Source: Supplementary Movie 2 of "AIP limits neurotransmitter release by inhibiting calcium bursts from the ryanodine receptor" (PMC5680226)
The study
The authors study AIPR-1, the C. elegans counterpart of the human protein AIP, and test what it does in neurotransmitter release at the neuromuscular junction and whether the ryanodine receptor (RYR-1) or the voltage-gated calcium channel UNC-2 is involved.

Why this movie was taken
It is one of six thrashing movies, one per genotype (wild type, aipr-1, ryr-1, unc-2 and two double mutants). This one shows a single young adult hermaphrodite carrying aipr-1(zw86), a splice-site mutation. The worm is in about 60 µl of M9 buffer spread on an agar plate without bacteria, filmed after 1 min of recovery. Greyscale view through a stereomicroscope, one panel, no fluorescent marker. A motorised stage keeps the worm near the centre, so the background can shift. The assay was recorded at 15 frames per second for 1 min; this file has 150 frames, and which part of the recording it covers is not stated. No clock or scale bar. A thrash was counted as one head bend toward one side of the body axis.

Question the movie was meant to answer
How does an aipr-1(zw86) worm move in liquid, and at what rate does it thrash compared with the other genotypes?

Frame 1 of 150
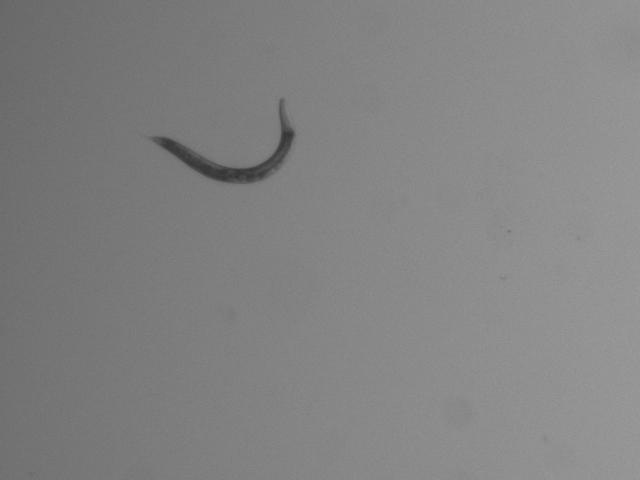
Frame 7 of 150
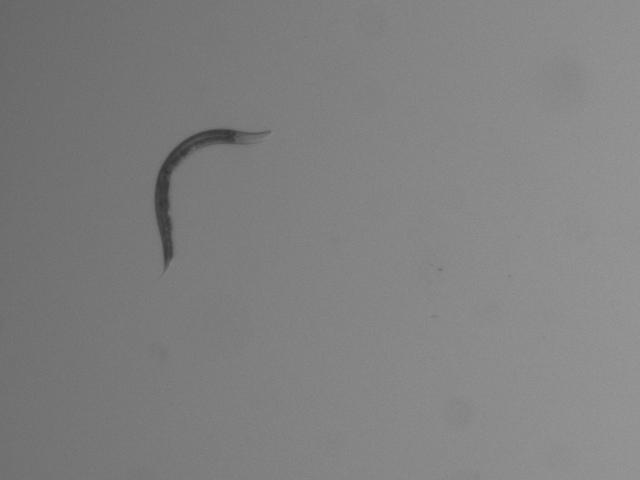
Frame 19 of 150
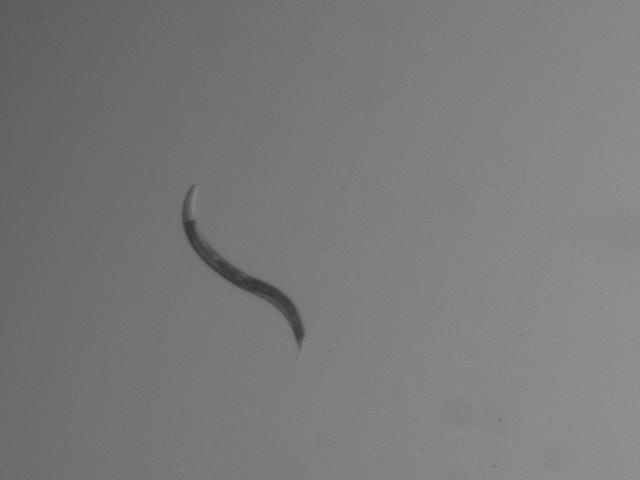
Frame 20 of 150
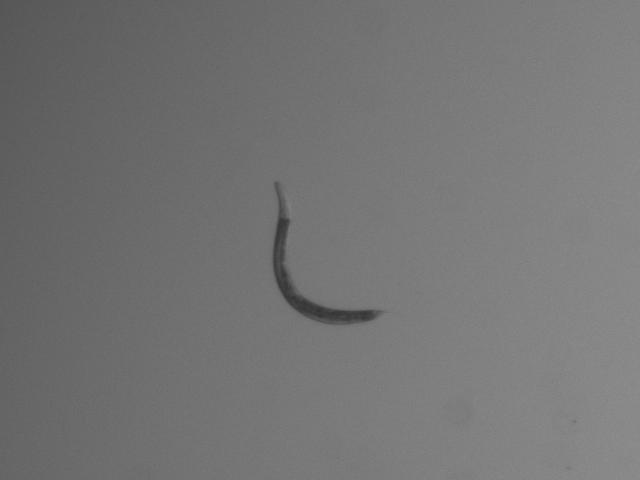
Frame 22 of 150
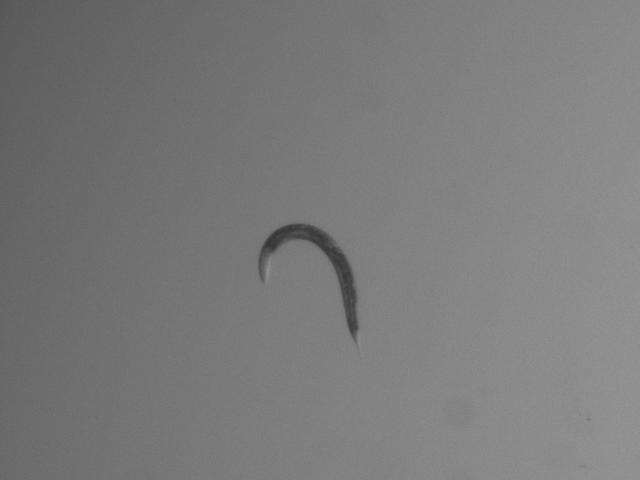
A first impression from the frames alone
Very fast thrashing with no loss of bend depth. The frames show about 37 full cycles (about 75 side changes) in 150 frames, roughly 3.6-3.8 cycles per second at the stated frame rate. The wild-type worm in the companion movie, as recorded in the notes, makes about 21 cycles. From established knowledge, about two cycles per second is usual for wild type in buffer, so this is high. A faster beat leaves each flank less time to contract and relax, so shallower bends might be expected. Deep C shapes instead recur from the first frame to the last. Inference: motor drive is stronger, or muscle is activated and relaxed faster, or both. A simple increase in tonic release would not obviously speed relaxation. The notes say the beat is lost in the ryr-1 and double-mutant aipr-1 ryr-1 worms, which fits a need for RYR-1, but each genotype is one animal.

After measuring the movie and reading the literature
Mutant worm thrashes faster, bends almost as deeply
In liquid, this one aipr-1 mutant worm beats about 1.7 to 1.8 times as often as the one wild-type worm filmed while its rms midbody bend is about 5-10% lower; the paper already reports the faster beat but does not measure bend depth.

A worm swims by bending to one side and then the other. The first reader said this aipr-1(zw86) worm does so unusually fast without bending less. I traced the midline in all 150 frames and in the five companion thrashing movies. There is one worm per genotype, so the movie shows what this worm does, not why.

The depth claim needs narrowing first. Midbody bend rms is 61.8 degrees against 64.9 in wild type after removing slow drift, and 62.1 against 69.0 without that step: about 5-10% lower. The deepest shapes are rarer than in wild type, which partly leans to one side. Still, 70 of 74 half cycles in the mutant reach 60 degrees, against 39 of 40 in wild type. The larger gap in peaks, 80 against 96 degrees, is mostly coarse sampling: wild type resampled to the mutant's four frames per cycle gives 80-91. Depth does not decline during the clip.

The speed is real: 75 side changes against 41, spread evenly through the clip, or about 3.8 against 2.1-2.2 cycles per second. The stage moves about every 15 frames in both files, and there are no duplicate frames or extra blur, so a different playback speed is unlikely.

Most of this is already published. Figure 4c plots about 430 against 260 thrashes per minute in 12-13 worms, lost when ryr-1 is mutated, and crawling is twice as fast. On cause, synaptic currents are rescued in neurons but not muscle, and muscle responds normally to applied transmitter. Excess release from motor neurons is the favoured reading. The reader's alternative, faster muscle, is not excluded, because I found no test of thrashing by cell type. Suppression by ryr-1 is weak evidence, since ryr-1 alone is slower than wild type. Body size may contribute: the mutant is 20% shorter.

One detail is not in the paper. In 36 of 38 cycles the mutant's tail-to-anterior bend ratio exceeds the wild-type median, with medians of 0.81 and 0.48, however the data are filtered. Against a general aipr-1 effect, the aipr-1 unc-2 worm gives 0.18 and the aipr-1 ryr-1 worm 0.58. With single worms this is only a lead, and the measure itself is known from CeleST. More frequent, deeper bends with excess release are already described for crawling goa-1 mutants, so the finding is of a known kind.

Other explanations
1. Different time base or dropped frames: about 3%. Against: same roughly 15-frame stage rhythm in both files, counts close to the plotted means. The rhythm is weaker evidence if the stage is clocked by frames.
2. Smaller body: 206 vs 258 px; authors call homozygotes small. Sole cause about 7%, contributor about 30%. Against: the aipr-1 unc-2 worm is smaller still (188 px) and not fast, though unc-2 itself slows worms.
3. Faster muscle contraction or relaxation from muscle RYR-1: about 10%. AIPR-1 is also in muscle; negative muscle rescue and RNAi concern currents, not swimming.
4. Individual or arousal difference: about 5% for frequency (12-13 worms in Fig. 4c agree); about 50% for the small depth difference and for tail depth.

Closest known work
Nearest: PMC5680226 (source, opened): same strain, frequency and RYR-1 dependence. Left as new: bend depth and head-to-tail decay in one worm.
PMC8947233 (opened): goa-1 mutants with excess ACh release crawl faster with more frequent and deeper bends; same kind of result, but crawling and another gene.
PMC7986531 (opened): loss of GABA transmission lowers swimming frequency and amplitude together; the opposite direction.
PMC4102393 (opened): CeleST already defines wave rate and head-to-tail attenuation in swimming; aipr-1 was not seen in the passages read.
PMC4277086 (opened): relates swimming frequency, curvature and muscle activation; aipr-1 not seen in the passages read.
PMC2729753 (opened): healthy wild type can exceed 4 thrashes per second.
PMC3403370 (opened, abstract only): body-shape mutants change locomotion.

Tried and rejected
Different playback rate, duplicate frames, motion blur and reversed aliasing: tested, not supported. Strict "no loss of depth": not supported. The 80 vs 96 deg peak gap as a real 17% loss: rejected, since resampled wild type gives 80-91. Frequency-depth trade-off: longer half cycles are deeper in aipr-1 (rho 0.28, p 0.015) and more clearly in wild type (rho 0.60), so a trade-off exists within each worm, which counts against the idea that speed costs no depth at all. Tail depth as an aipr-1 effect independent of background: against, aipr-1 unc-2 per-cycle ratio is 0.18 and aipr-1 ryr-1 0.58 (7 cycles); the aipr-1 unc-2 value depends on filtering (0.62 raw, 0.29 high-passed) because its tail is held bent. The aipr-1 unc-2 movie gives up to 41 side changes (246/min) against about 160/min plotted, so a clip need not match its group mean. The Mann-Whitney p in a check treats cycles as independent and is not used. ryr-1 head direction was ambiguous (agreement 0.52), so no head-to-tail claim there. A check returned nothing and a check failed; both were redone.

